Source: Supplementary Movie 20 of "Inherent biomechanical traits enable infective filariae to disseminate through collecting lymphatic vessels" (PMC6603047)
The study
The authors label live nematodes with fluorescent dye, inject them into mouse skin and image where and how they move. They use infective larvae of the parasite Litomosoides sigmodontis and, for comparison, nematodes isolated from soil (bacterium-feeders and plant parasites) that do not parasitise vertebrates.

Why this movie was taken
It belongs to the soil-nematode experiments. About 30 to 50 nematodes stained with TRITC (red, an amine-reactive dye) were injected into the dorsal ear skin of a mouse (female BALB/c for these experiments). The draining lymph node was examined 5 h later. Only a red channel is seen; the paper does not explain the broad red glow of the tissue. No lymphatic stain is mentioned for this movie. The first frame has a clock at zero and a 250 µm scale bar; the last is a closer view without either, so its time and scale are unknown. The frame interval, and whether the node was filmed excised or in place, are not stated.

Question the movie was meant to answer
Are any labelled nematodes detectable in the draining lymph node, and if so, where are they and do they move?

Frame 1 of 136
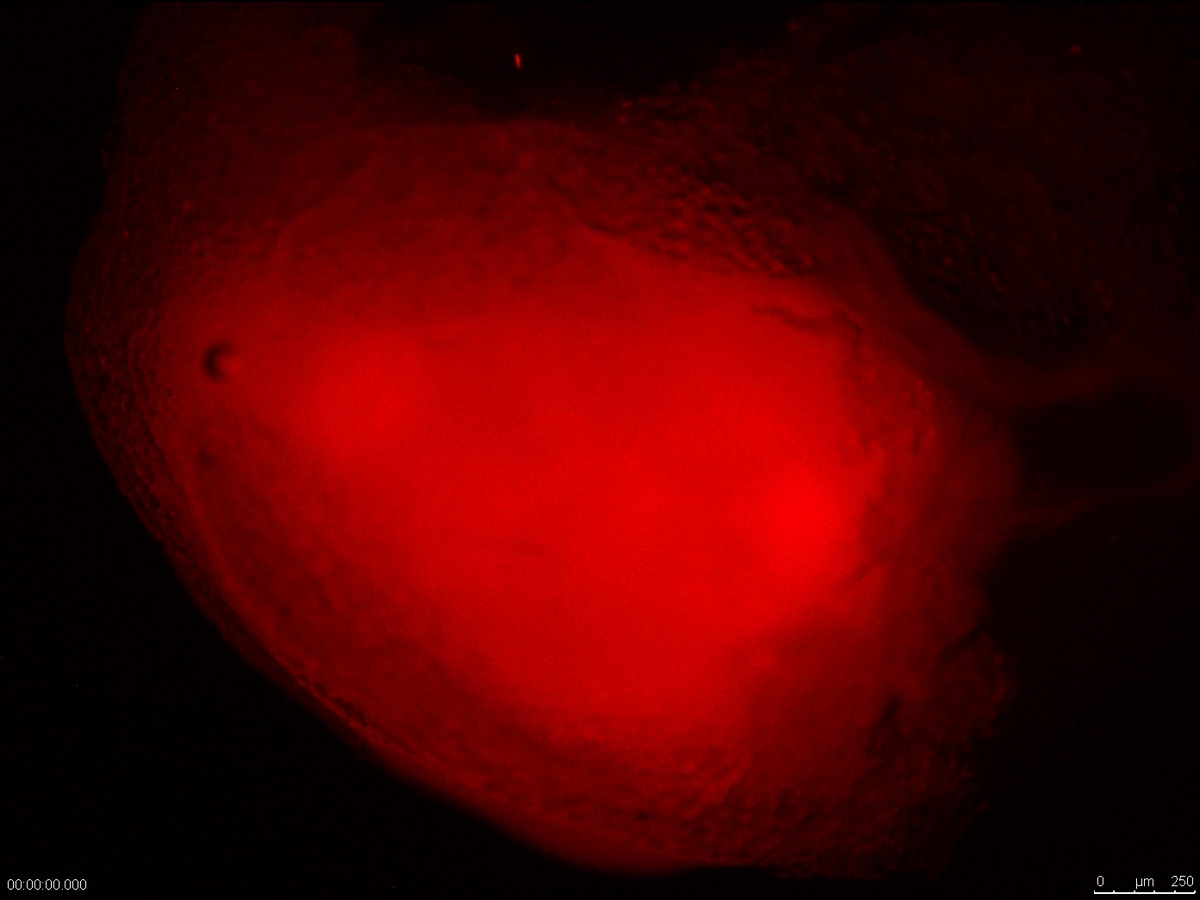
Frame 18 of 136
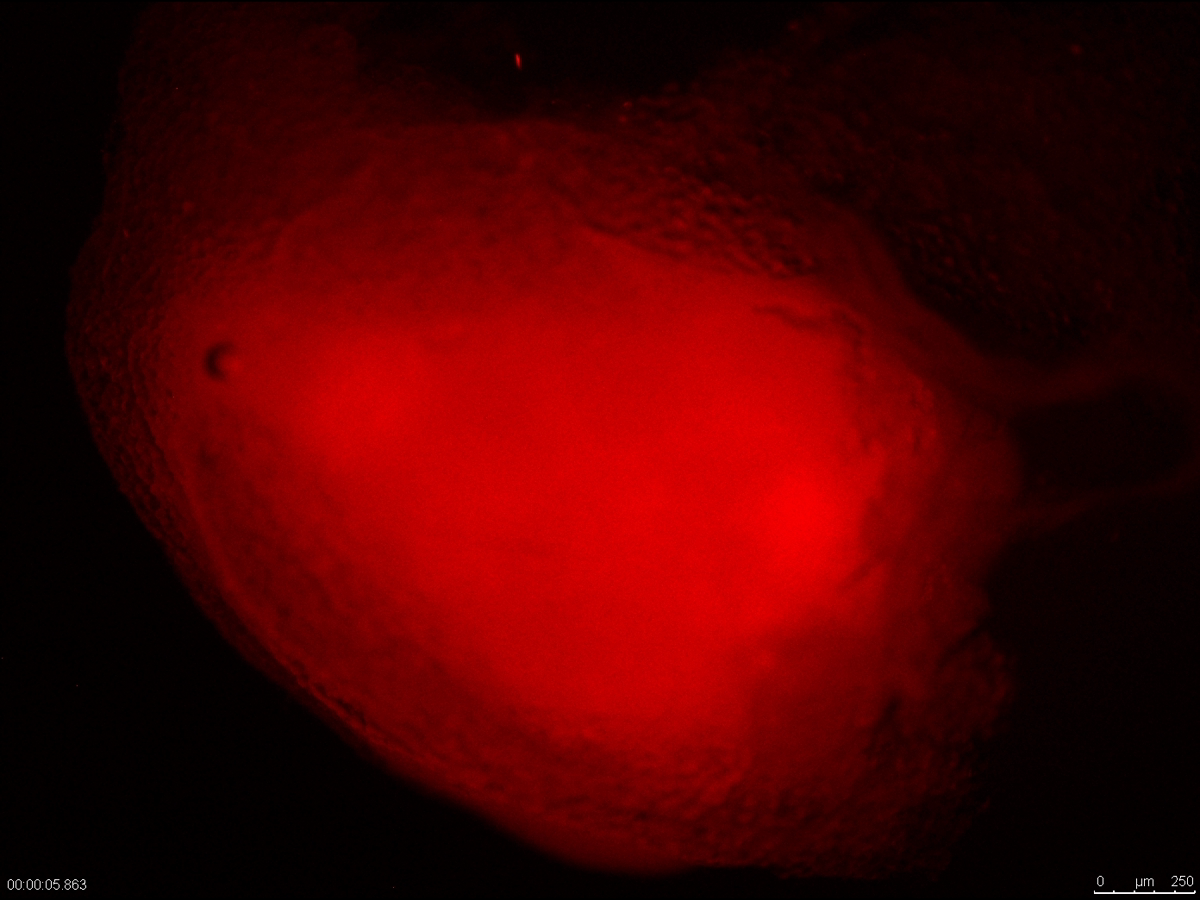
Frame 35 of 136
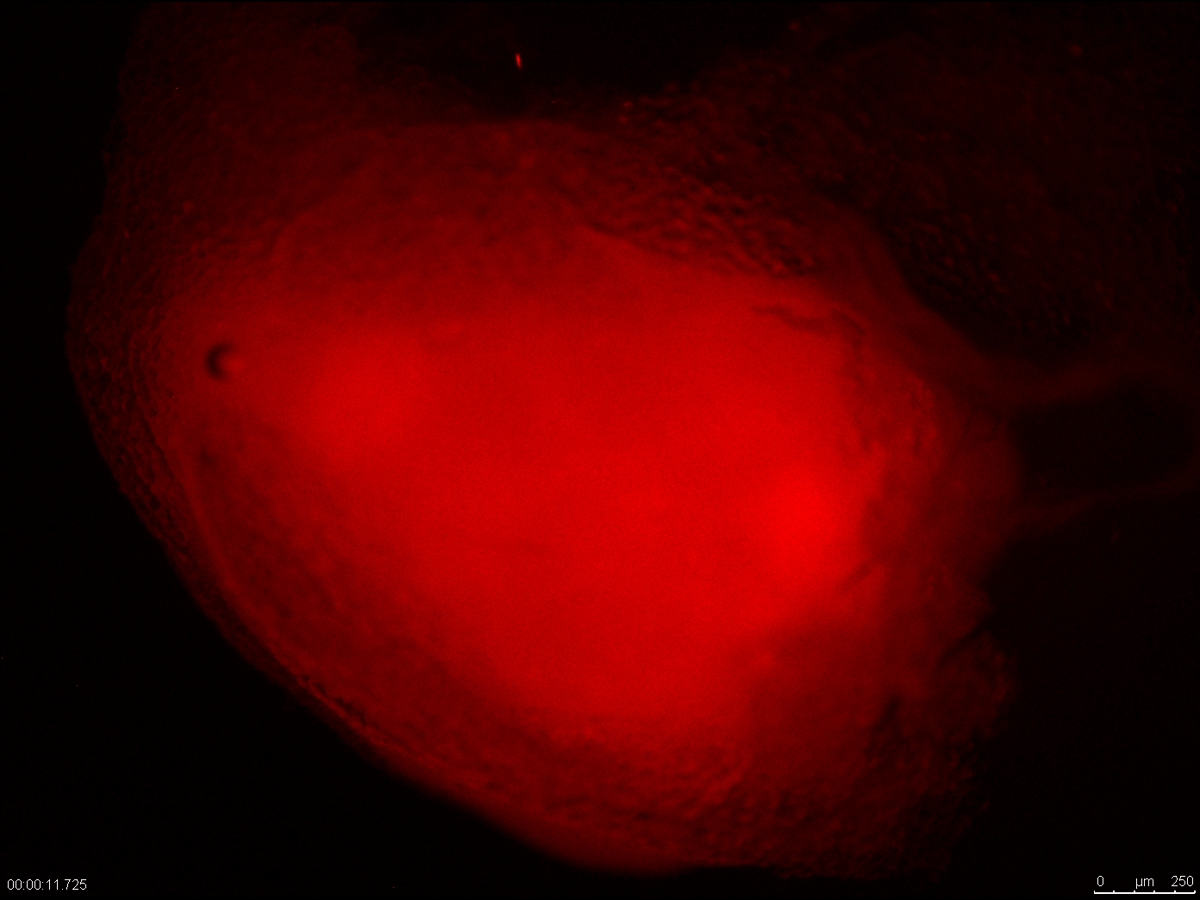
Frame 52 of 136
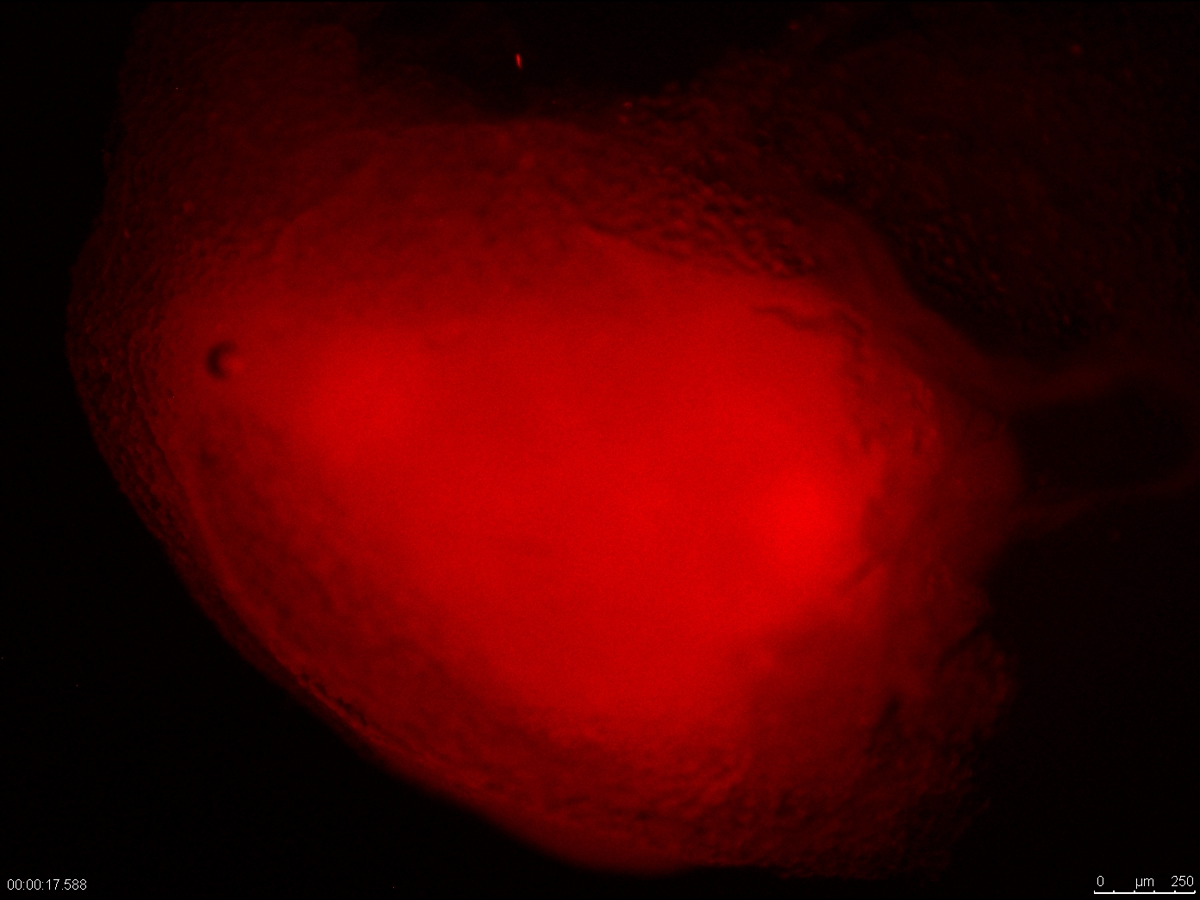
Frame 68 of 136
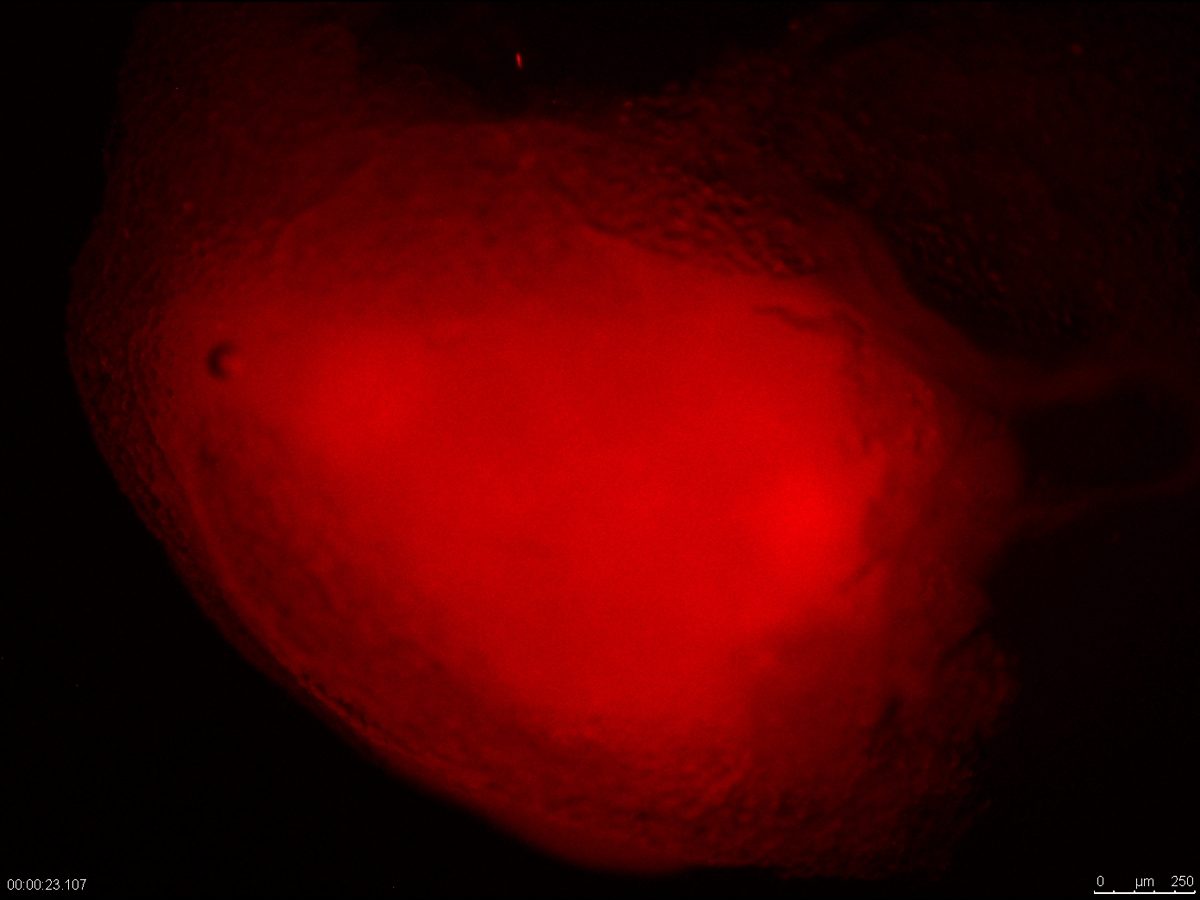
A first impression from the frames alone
One small patch in the node moves by itself, probably a live soil nematode 5 h after injection. Seen: over 23.1 s one blurred patch about 90 by 110 µm shrinks, flares, spreads and splits into two lobes, while tissue some tens of micrometres away keeps its pattern and sharpness. Known: nematode bends take from half a second to a few seconds, and lymph from the skin drains to this node. Inferred: a labelled nematode with no history of living in vertebrates has arrived with working muscle and nerve. Reaching the node alive would then not need parasite-specific guidance. The change is faint, about a tenth of the local glow, and is hard to see in small stills, so the identification rests on motion and not on a traced body.

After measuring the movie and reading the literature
A live soil worm twitching in a lymph node
In the one lymph-node movie, one small patch near the edge of a mouse lymph node moves on its own while the nearby tissue stays still; the paper itself reports it as a soil worm still active hours after injection into the ear.

What cannot be tested comes first. There is one node movie, from one mouse. No worm-free or killed-worm node, section or sinus stain is available, and no body can be traced. Identity therefore rests on motion and on the authors' statement, and the route to the node is untested.

The first reader saw one small patch inside the node margin changing shape on its own. It does: 1 patch in 1 node movie. It is the strongest changing spot in the field, about 109 by 77 µm, before and after slow trends are removed. Its lobes brighten and dim in exchange by about 10-15%, with repeated short flares. It is active in 25 of 67 frame steps, against at most 1 of 67 in any of 60 brightness-matched control windows. Tissue drifts less than one pixel, and the patch does not follow the margin. The enlarged half is a replay.

A labelled soil nematode seen through skin in Movie 15 is active in nearly every step (70 of 73, 141 of 142), and worms in Movie 13 visibly bend. The node patch is less active than that. Two more results go against an easy identification. A bubble-like object in the same node passes the activity test in 12 of 67 steps, and about half of the patch's own variance is a slow one-way trend. The two still differ: the bubble-like object is almost one steady creep (92% in one component), while the patch has a clear second component (21%) and reverses. I put a live nematode at about 85%.

The source paper already says this: a single actively moving soil-derived nematode at the subcapsular sinus of the draining node, citing this movie. The caption adds that the node was excised, that the glow is autofluorescence, and that an arrow marks the worm; I saw no arrow in the frames I viewed. None of the five figures shows this node.

The reader's wider inference, that arrival needs no parasite-specific guidance, is the paper's conclusion too. One worm in one node cannot separate active migration from carriage by lymph.

A possible second worm, about 0.8 mm away, does not hold up: its two patches score 0 and 1 of 67 in the matched test. The nearest other paper I opened, PMC6978462, shows filarial larvae in the same position in the node. As a discovery, this finding is already in print.

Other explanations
1. Fluid, bubble or loose tissue near the cut margin: about 10%. For: ex vivo node; the bubble-like object is active in 12 of 67 steps. Against: that object is 85% slow trend with one dominant component (92%), while the patch is 53% trend with a second component of 21% and reverses; patch change is not significantly related to bubble displacement (Spearman 0.14, p 0.25). Two loose-edge spots score 0 of 67.
2. Drift, focus or bleaching: under 1%. Drift is below 1 px, control windows are flat and 60 matched windows give at most 1 of 67.
3. Contraction of a lymphatic or the capsule: about 2%. No contraction control exists; the neighbouring margin does not move with it.
4. A dead worm rocked passively: about 2%. Surrounding tissue is still, but no killed-worm control exists.

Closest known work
- PMC6603047 (source, opened): the same event, movie and conclusion. It also reports 15 filariae in four nodes, from 18 min after injection. Nothing of the main finding is left as new.
- PMC6978462 (opened, passages): labelled L. sigmodontis in the draining node 1.5 h after ear injection, subcapsular by collagen IV; also says free-living nematodes enter lymphatics. Differs: node images are of a parasite.
- PMC4182768 (opened, passages): Halicephalobus gingivalis, a free-living nematode that can infect horses, with earlier histological findings in lymph nodes. Differs: opportunistic pathogen, post-mortem, no motion.
- PMC1569853 (title and abstract only): Pelodera in dog skin, not the node.

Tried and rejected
- Zoomed half as a second observation: it is a replay.
- Unsmoothed registration gave almost no drift, probably locked to fixed pattern; repeated on band-passed regions.
- A common jolt: patch versus bubble displacement Spearman 0.14; versus the second pair 0.37 (p 0.002) and 0.11; versus change in the bubble window 0.12. The 0.37 goes against full independence and is unexplained.
- Activity threshold as a worm detector: rejected as sufficient alone, because the bubble-like object passes with 12 of 67.
- Second worm: lowered after the matched test.
- The 43% peak relative change is a max-minus-min extreme and is not the effect size.
- The dark gaps in the margin are fixed, not the worm.
- Literature searches gave no closer case.

